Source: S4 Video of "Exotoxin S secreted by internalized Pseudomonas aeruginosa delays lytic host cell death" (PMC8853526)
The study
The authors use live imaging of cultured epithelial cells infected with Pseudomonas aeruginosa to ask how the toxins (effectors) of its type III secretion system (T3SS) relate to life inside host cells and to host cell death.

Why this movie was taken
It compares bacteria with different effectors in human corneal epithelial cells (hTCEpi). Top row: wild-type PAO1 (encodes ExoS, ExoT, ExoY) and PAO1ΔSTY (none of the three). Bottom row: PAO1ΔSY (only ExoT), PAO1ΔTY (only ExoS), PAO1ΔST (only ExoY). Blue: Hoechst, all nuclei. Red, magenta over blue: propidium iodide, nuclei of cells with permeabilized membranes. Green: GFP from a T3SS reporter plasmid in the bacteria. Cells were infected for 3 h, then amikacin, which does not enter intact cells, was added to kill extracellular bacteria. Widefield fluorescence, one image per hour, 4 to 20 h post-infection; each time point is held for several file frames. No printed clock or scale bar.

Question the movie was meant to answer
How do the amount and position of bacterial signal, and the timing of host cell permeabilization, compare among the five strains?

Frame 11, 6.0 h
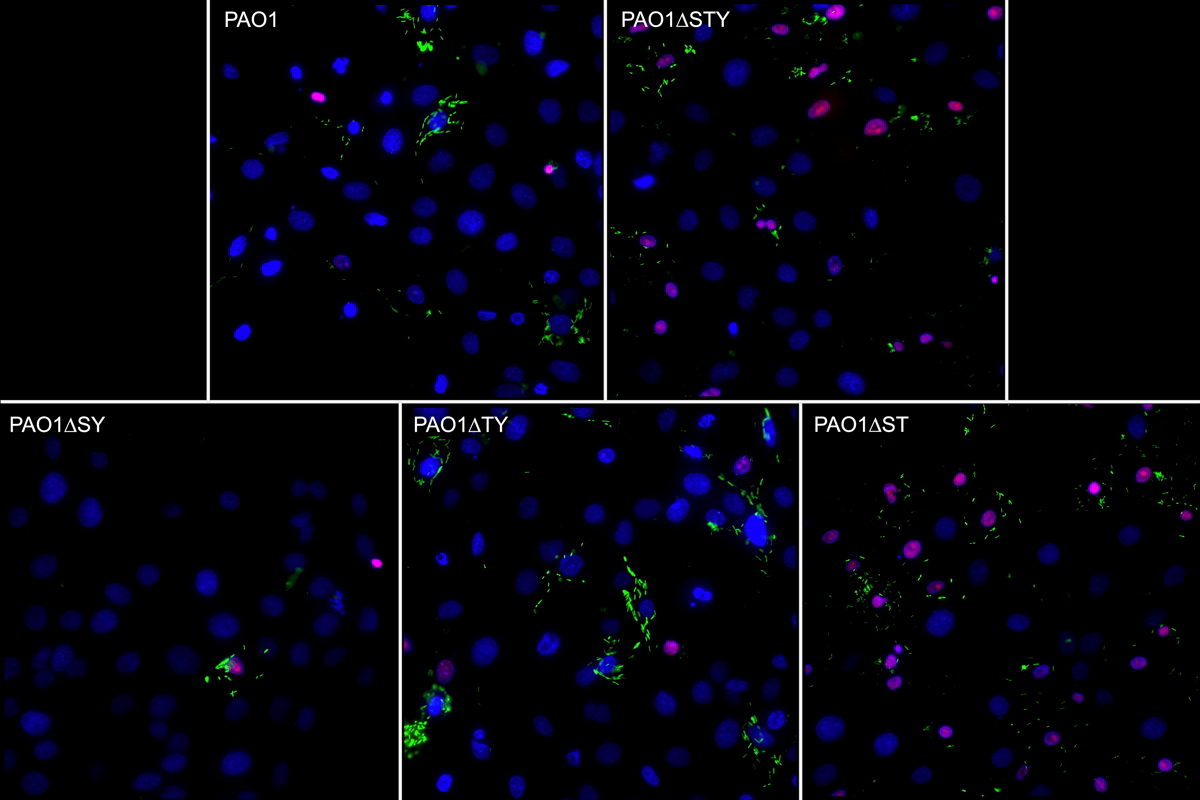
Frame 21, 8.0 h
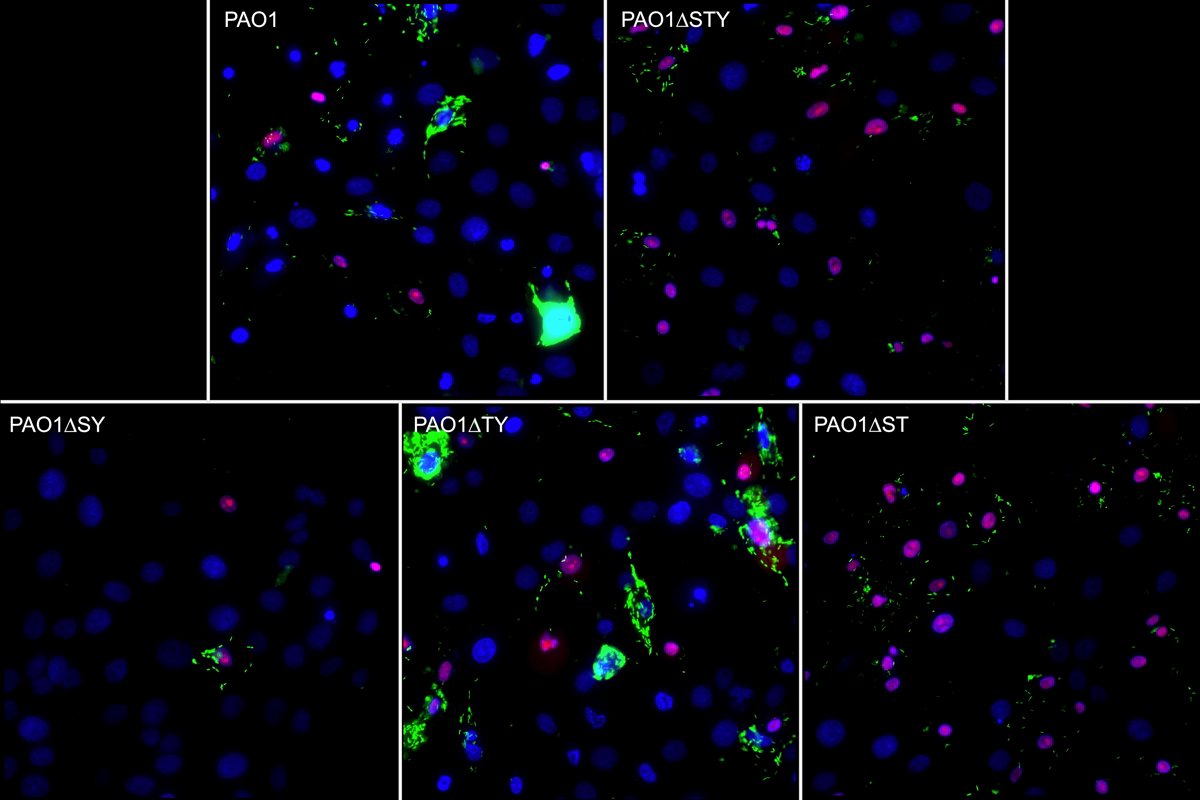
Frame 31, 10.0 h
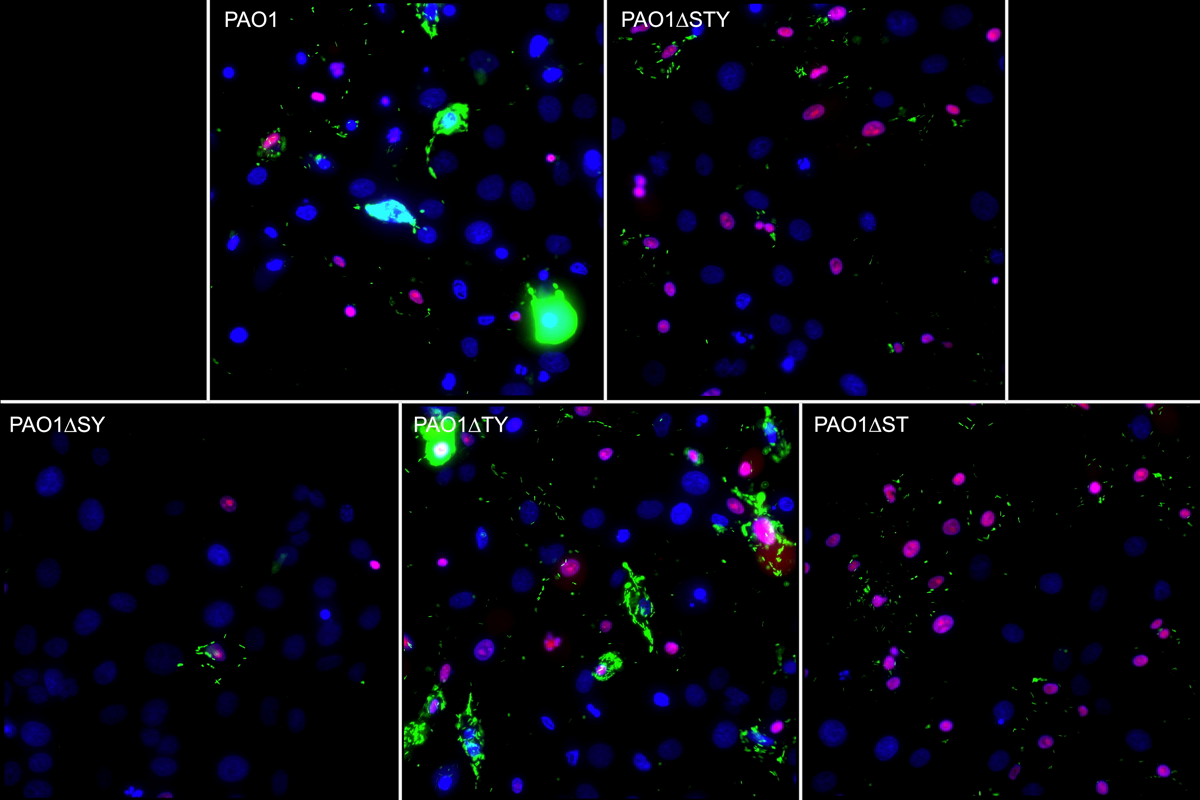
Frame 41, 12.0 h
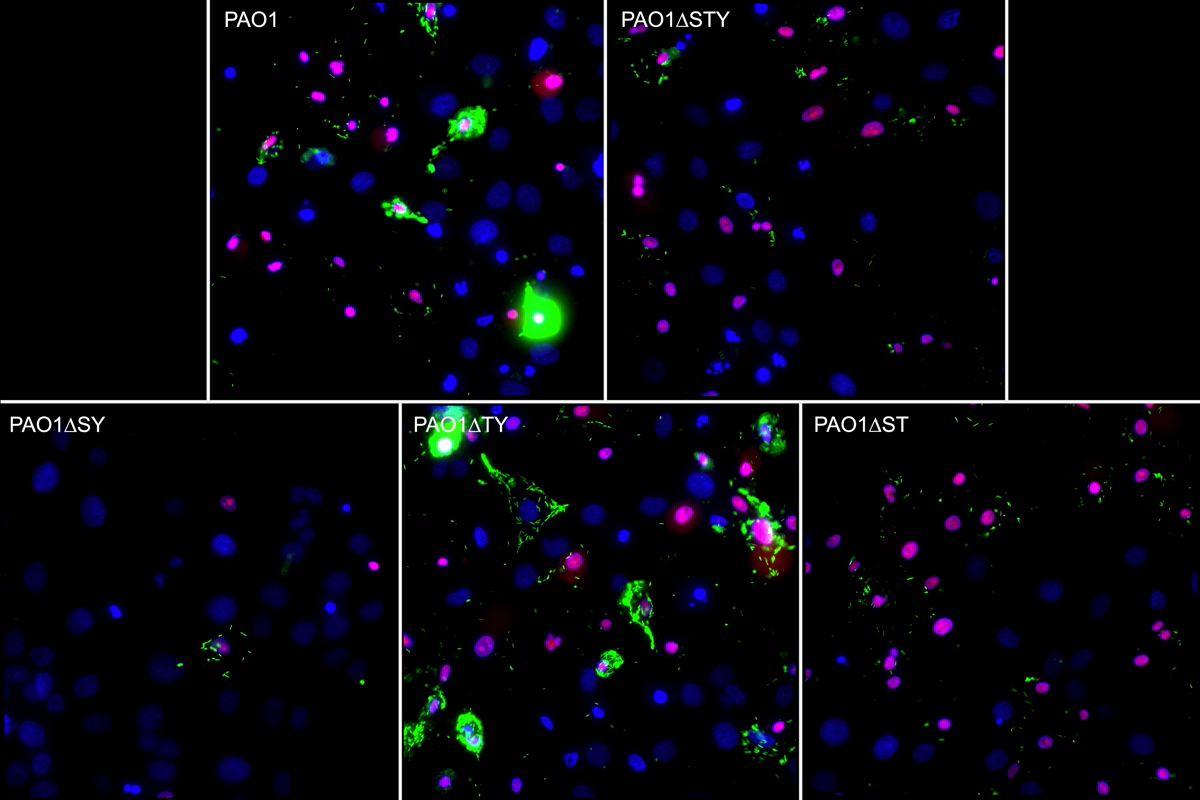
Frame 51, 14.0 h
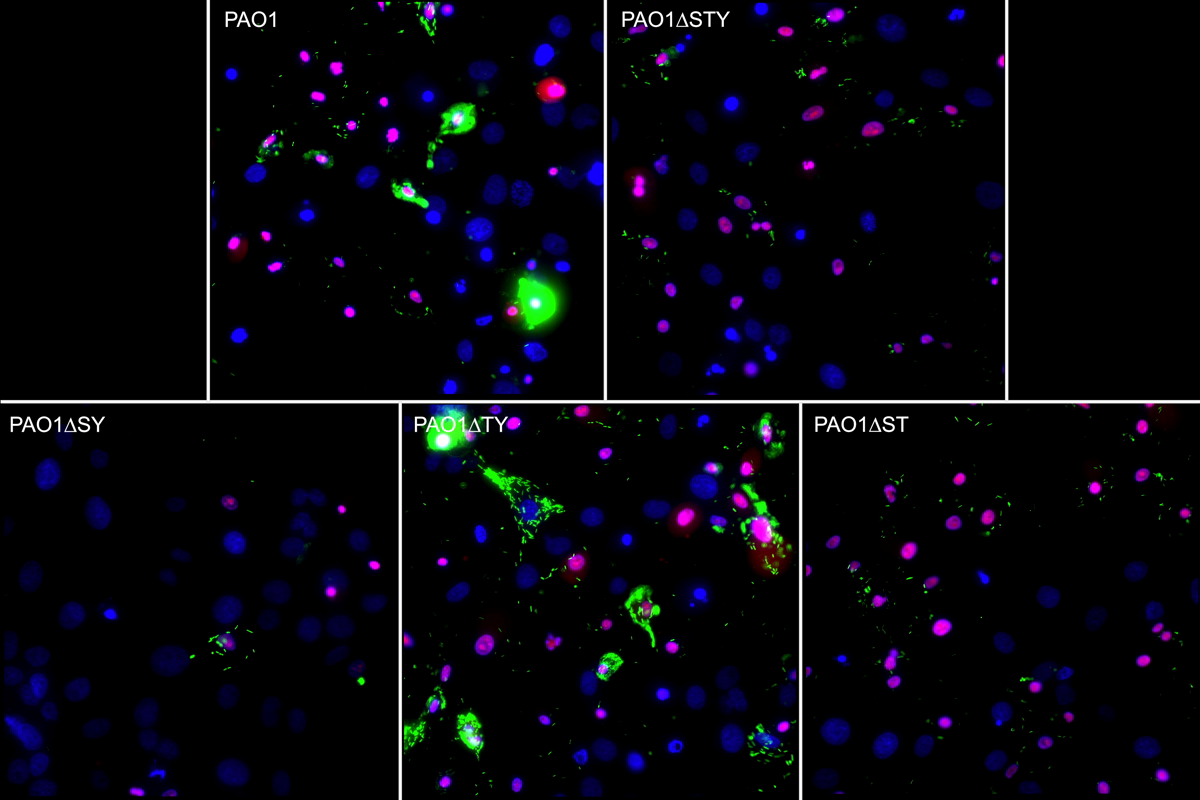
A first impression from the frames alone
A packed host loses most of its cytosolic nuclear-dye-channel signal about an hour before propidium iodide enters, while keeping its GFP. Seen: at 8 and 9 h the large host's cell body is saturated in both the GFP and nuclear-dye channels. By 10 h the peripheral nuclear-dye-channel signal has mostly gone and only the centre keeps it, yet clear propidium iodide entry appears at 11 h. The earlier notes treated the two as simultaneous, which does fit the spindle host (signal at 10 h, lost with dye entry at 11 h). Inference: membrane integrity may fail in steps, with a small or selective leak, altered export or quenching before the opening that admits propidium iodide. GFP, probably inside bacteria, stays. Rounding and focus change at 10 h could also dilute the signal.

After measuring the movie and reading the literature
Dying host's blue glow fades before red dye
One of four corneal cells that were packed with bacteria and glowing blue lost more than half of that glow an hourly frame before the red death dye became visible, but a partly stained cell in another movie suggests this is one membrane failure caught partway rather than a separate early stage.

The question is whether a host cell's membrane fails in steps. That cannot be decided here: the needed test, frequent unsaturated imaging of a packed host with a no-Hoechst control, is not in these files, and only 1 of 4 counted hosts shows the lead.

Seen. A large wild-type-infected corneal cell fills with bacteria and its whole body glows in the nuclear-dye channel. Summed blue falls 56% from 9 to 10 h (495,734 to 217,584) and reaches 67,159 at 11 h; clipping at 9 h means the true fall is probably larger. Propidium iodide is not above merge crosstalk at 10 h (red 45 at 8, 9, 10 h) and is saturated at 11 h. GFP does not fall, though it is clipped. The cell rounds in the same step, but its blue halo collapses (28.0 to 3.2) while its green halo holds (26.4 to 23.8), so focus alone is a poor explanation. Hosts as green but not blue exclude bleed-through.

Repeat. Among 4 packed, blue-filled hosts, the other 3 lose blue in the hourly step in which PI appears: the spindle host, one ExoS-only host and one in S5. The S5 host is informative: at 15 h its blue is gone while nuclear red is only about half-way (49, then 112-132, then 250). I had first called it simply simultaneous. Four unpacked cells viewed split two and two.

Against me. PI at 10 h is not even faint. One S5 host seems to keep blue as PI enters, among overlapping neighbours. Automated counts disagree between movies (5 of 12 in S4, 1 of 21 in infected S1), and the haze survey failed its uninfected control. The 5-min movie S3 was underpowered: 2 of 5 nuclei had any signal to lose. The best published analogue has the opposite order for proteins.

Reading, inferred (about 50%): one terminal failure caught partway. Soluble material leaves, PI takes longer to become visible (5-35 min from detection to half plateau in 7 S3 nuclei), and bacteria stay caged. A separate selective leak has about 17%, a change in the blue source about 18%. The source is unidentified; pyoverdine, larger than PI, would have to be quenched rather than leak.

The source paper shows cyan hosts in Figs 5A and 6A; I found no comment on them, and Figs 1, 3, 7 and 9 do not plot this. Graded, separable permeabilization is known from pyroptosis (PMC5682879). What is left as new is one host, one frame.

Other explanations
1) A distinct, selective leak well before the PI-admitting opening: about 17%. For: 1 of 4 packed hosts; 2 of 4 unpacked blue-hazed cells viewed fade over about 2 h before PI. Against: 3 of 4 packed and 2 of 4 unpacked lose blue in the PI step; unpacked cells were hand-picked; half-way PI in S5.
2) The blue source changes in an intact cell (Hoechst efflux or redistribution, NAD(P)H, pyoverdine quenching): about 18%. For: not GFP bleed; haze also without GFP reporter. Pyoverdine is read at 405/460 nm, about 1,365 Da, iron-quenched (PMC10913452); being larger than PI it would have to be quenched, not leak selectively. Against: no spectral or dye-free control.
3) Rounding, focus, saturation or display floor alone: about 14%. For: area +20% in the same step; blue clipped at 9 h; PI display floor unknown. Against: summed blue falls at least 56% and the blue halo collapses while the GFP halo does not.
4) GFP bleed, merge artefact or splicing: about 1%.

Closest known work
Nearest: PMC5682879 (opened), single-macrophage pyroptosis: dyes enter in order of size (Sytox Blue 400, PI 668, EtBr2 857 Da) and cytosolic GFP/tdTomato starts to fall 4-5 min after permeabilization. Same: graded permeability and separable steps in lytic death. Differs: minutes, dye entry first, macrophages, no packed Pseudomonas. Left as new: only that one PAO1-packed epithelial host lost a blue cytosolic signal at a frame with no visible PI.
PMC10913452 (opened): pyoverdine is blue-fluorescent and enters bronchial cells; same: possible source; differs: purified, punctate, not tied to PI.
PMC10611922 (not opened, abstract opening): organelles stay in pyroptotic corpses while soluble proteins leave. PMC6934533 (not opened, abstract opening): PI and SYTOX Green differ in sensitivity, in bacteria.

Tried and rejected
- Automatic search for blue+green areas: 8 events, 5 in S4 and 3 in S5. Only 3 are blue-filled bodies that empty (large, spindle, S5 131,839); others are nuclear overlap, label text or already PI-positive clusters. It missed the fourth, dimmer host (ΔTY), found by eye, so 4 is not a full census.
- Counter-case: S5 591,496 keeps blue (188 -> 165) as PI enters, but saturated neighbours overlap it; not counted.
- TY (122,349): the tracker puts half-blue at 9 h, after PI at 8 h, the opposite order; not used, same tracker failed below.
- GFP-poor cells with perinuclear blue >=20 before PI: below half of peak before PI in 5 of 12 in S4 but 1 of 21 in infected S1; the one uninfected cell also did so. Low values, annulus shifts as nuclei shrink: no support claimed.
- Haze episodes: 9 arose in the no-bacteria field; the two distinct ones inspected are neighbouring nuclei. Set aside.
- S3 5-min test: underpowered.
- A check crop missed the host; a check core tracking drifted after 10 h; neither used. S5 pixel PI counts in a check include label text; a check replaces them.

